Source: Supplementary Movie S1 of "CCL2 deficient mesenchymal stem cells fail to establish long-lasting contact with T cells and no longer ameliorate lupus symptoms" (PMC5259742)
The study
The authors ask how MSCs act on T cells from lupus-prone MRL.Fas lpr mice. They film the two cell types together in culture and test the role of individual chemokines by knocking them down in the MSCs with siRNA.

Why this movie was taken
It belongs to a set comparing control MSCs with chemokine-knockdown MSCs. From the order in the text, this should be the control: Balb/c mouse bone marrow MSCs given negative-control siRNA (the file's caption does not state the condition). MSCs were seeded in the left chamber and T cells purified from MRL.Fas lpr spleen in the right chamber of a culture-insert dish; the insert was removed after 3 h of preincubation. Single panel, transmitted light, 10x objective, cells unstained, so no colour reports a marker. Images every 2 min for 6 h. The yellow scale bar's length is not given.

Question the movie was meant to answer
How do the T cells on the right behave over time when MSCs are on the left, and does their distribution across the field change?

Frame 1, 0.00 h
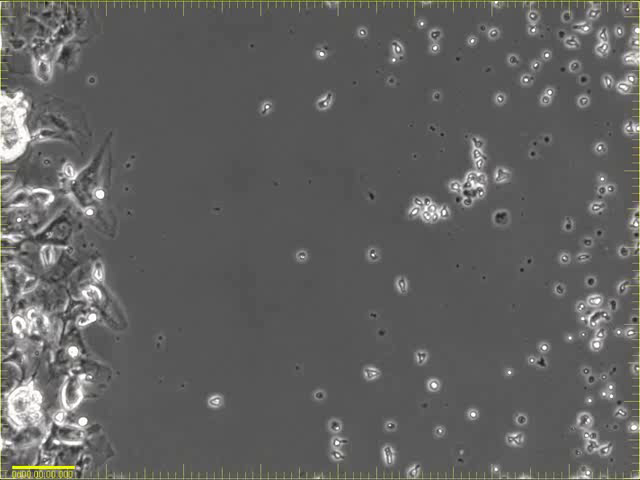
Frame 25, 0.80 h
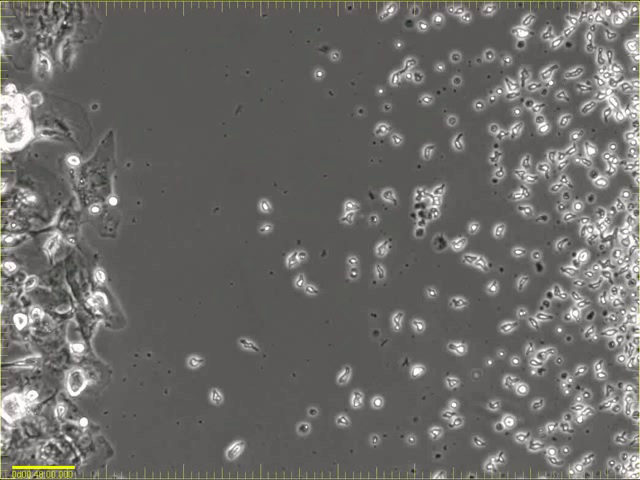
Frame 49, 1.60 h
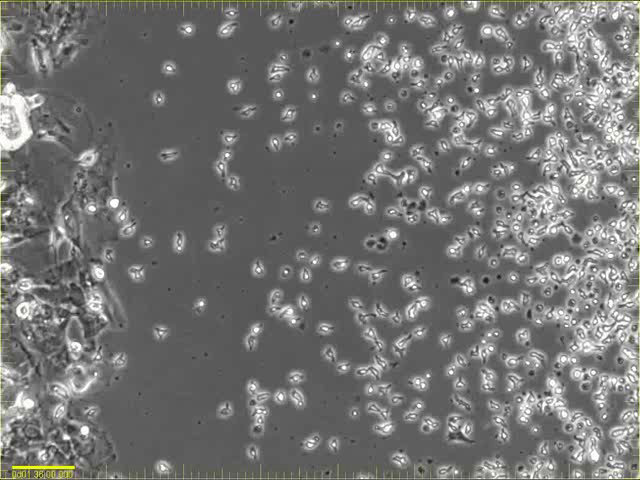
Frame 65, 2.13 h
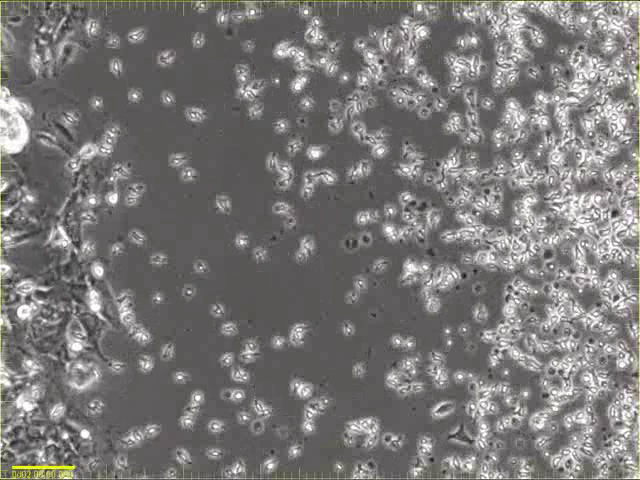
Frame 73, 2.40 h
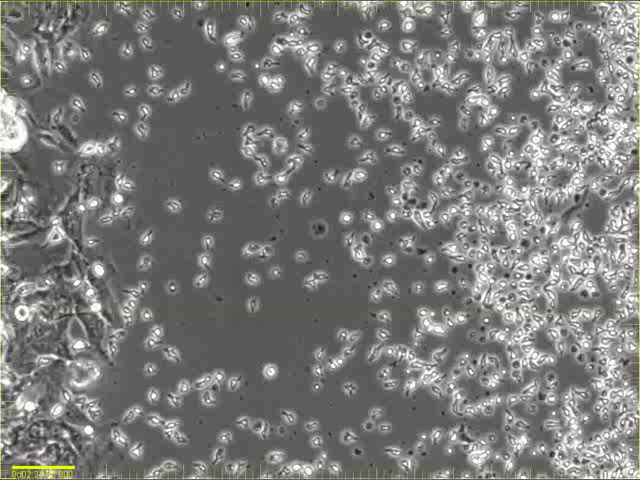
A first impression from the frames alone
A dark granular cell and the T-cell bias toward the MSCs start at about the same time, after a quiet first 0.2–0.4 h. Seen: the dark granular cell sits almost still at 0.00 and 0.17 h, shifts slightly by 0.33 h, then covers clearly larger distances toward the MSCs by 0.67–1.00 h. The dark members of the nearby cluster make most of their early shift in the same window. The notes put the T-cell change, from evenly split steps to about three quarters toward the MSCs, at about 0.4 h. Inference: a shared start suggests a shared cause. One possibility is a current or tilt that began after insert removal. Another is a chemoattractant front that needs time to diffuse across the gap, with moving T cells then pushing the bodies. The second is weakened because no T cell touches the granular cell for most of this time, unless that cell is itself a chemotactic phagocyte. If the cause is physical, part of the apparent attraction is drift.

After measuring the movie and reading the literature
Loose debris and T cells reverse direction together
In the one control movie, loose specks of debris switch from drifting away from the stem cells to drifting toward them about 12 minutes in, close to when the T cells and a large dark cell do the same, so some of the early apparent T-cell attraction may be passive drift.

What is missing comes first. There are no beads, no dish without MSCs and no replicate control movie, and the test of step-by-step coupling between debris and T cells came out negative (r=0.25, p=0.37 after the turn). The cause is therefore not shown.

The coincidence itself is real within the true 4-min spacing. The granular cell stays near x=500 until about 0.27 h, then moves toward the MSCs at 4–11 px per step until 1.0 h, and pauses beside the mixed cluster. The T cells are not evenly split at first. They step away from the MSCs (+2.5 px, 49 steps) and reverse at 0.27 h, with a bootstrap range of 0.20–0.60 h. The cluster is a weaker match; most of its shift falls at 0.47–0.80 h.

The dish holds its own tracers: small loose dark specks. They drift right (+1.7 px, 62 steps) and then left (-3.4 px, 202 steps), turning at 0.20 h (0.20–0.33 h). The MSC edge does not move in x, so this is not the stage. Specks in the sparse gap join later, by 0.4–0.8 h, and specks at the far right never showed the rightward phase, so the motion is not one uniform current.

Of five gap movies measured, only the control has debris moving toward the MSCs. In S2 and S4 (CCL2 knockdown by order in the text, CCR2 antagonist) it goes right and up, in S3 (Ccl2-/-) it hardly moves in x, and in S5 (human MSCs) it goes right. On the vertical axis, where MSCs should make no gradient, T-cell drift follows debris drift across the five movies (r=0.95, slope about 0.5). T cells scored as still also creep left in S1 (-1.0±0.3 px). These support passive carriage of some T cells. Applying the vertical slope horizontally would leave no net T-cell drift in S1 before 2 h, but that is extrapolation.

Against full carriage, T cells in the gap barely moved at 0.4–0.8 h (-0.8±1.3 px) while debris there did (-3.3±0.7), and fast T cells were strongly biased later. The granular cell outran debris and stopped while debris continued, so it may be a crawling phagocyte; nothing identifies it.

My judgement is that drift toward the MSCs is present in S1 and probably adds to the early T-cell bias, alongside possible real attraction. The transwell results (Figs 4d, 5c) do not depend on these movies. The paper mentions no drift control. Flow is a known hazard in chemotaxis chambers (PMC3118187), so this is a new case of a known kind.

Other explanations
1. CCL2 front arriving at 0.2–0.4 h, active T-cell chemotaxis, debris turn coincidental or T-cell-driven. For: no coupling after the turn; fast steps strongly biased; S5 T cells move slightly left against rightward debris; transwells (Figs 4d, 5c) support CCL2. Against: debris turns in the sparse gap too; T cells first move right along with debris. About 30% as sole cause of the S1 T-cell bias; likely to coexist with drift. 
2. Granular cell is a crawling phagocyte. For: irregular edge at frames 1–3, vacuolated look, faster than debris, pauses by the cluster, seems to move on later (identity by eye); depletion used B220, GR-1 and CD11c only, purity >90%. Against: smooth sphere with no visible leading edge while moving, onset near the debris turn. About 45%; no marker, one cell. 
3. T cells push the dark bodies. Cluster: plausible, about 50% (T cells attached). Granular cell: about 5%, no T-cell contact until about 0.73 h. 
4. Stage drift: under 2%. 
5. Linking error in debris: about 7%; shift recovery, 8-min lag and displacement map agree, null slightly biased rightward.

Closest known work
PMC3118187 (opened, passages) is the nearest method paper: in the mu-Slide chemotaxis chamber, plugs are used to prevent evaporation flow, and air bubbles changing with temperature induce flow that disturbs gradients. Same: flow is a known hazard in chemotaxis assays. Differs: sealed chamber, no debris tracers, no T cells in an insert dish. PMC5259742 (opened) is the source: same movies, CCL2-dependent migration, no drift analysis. PMC6706139 and PMC8700135 (abstracts only) concern floating cells and sampling limits. What is left as new is only the measured debris turn in S1 and the unlike drift directions among this paper's movies.

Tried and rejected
Tests the claim needs that could not be run: added beads, a no-MSC dish, replicate movies, a marker for the granular cell. The step-by-step coupling test was run and came out against the claim (r=0.25 after the turn). Earlier granular trackers failed and were replaced by hand-seeded centroids. A 4 px linking radius kept only stuck debris and so could not see drift. Debris is sparse after 1.2 h and unreliable after 2 h (n=7–8). Cross-lag cannot order debris and T cells (lags 0 and +1 equal). S2 has uneven cadence and an odd first frame, so only frames from 12 on were used. No absolute speeds: the S1 bar length is not given.

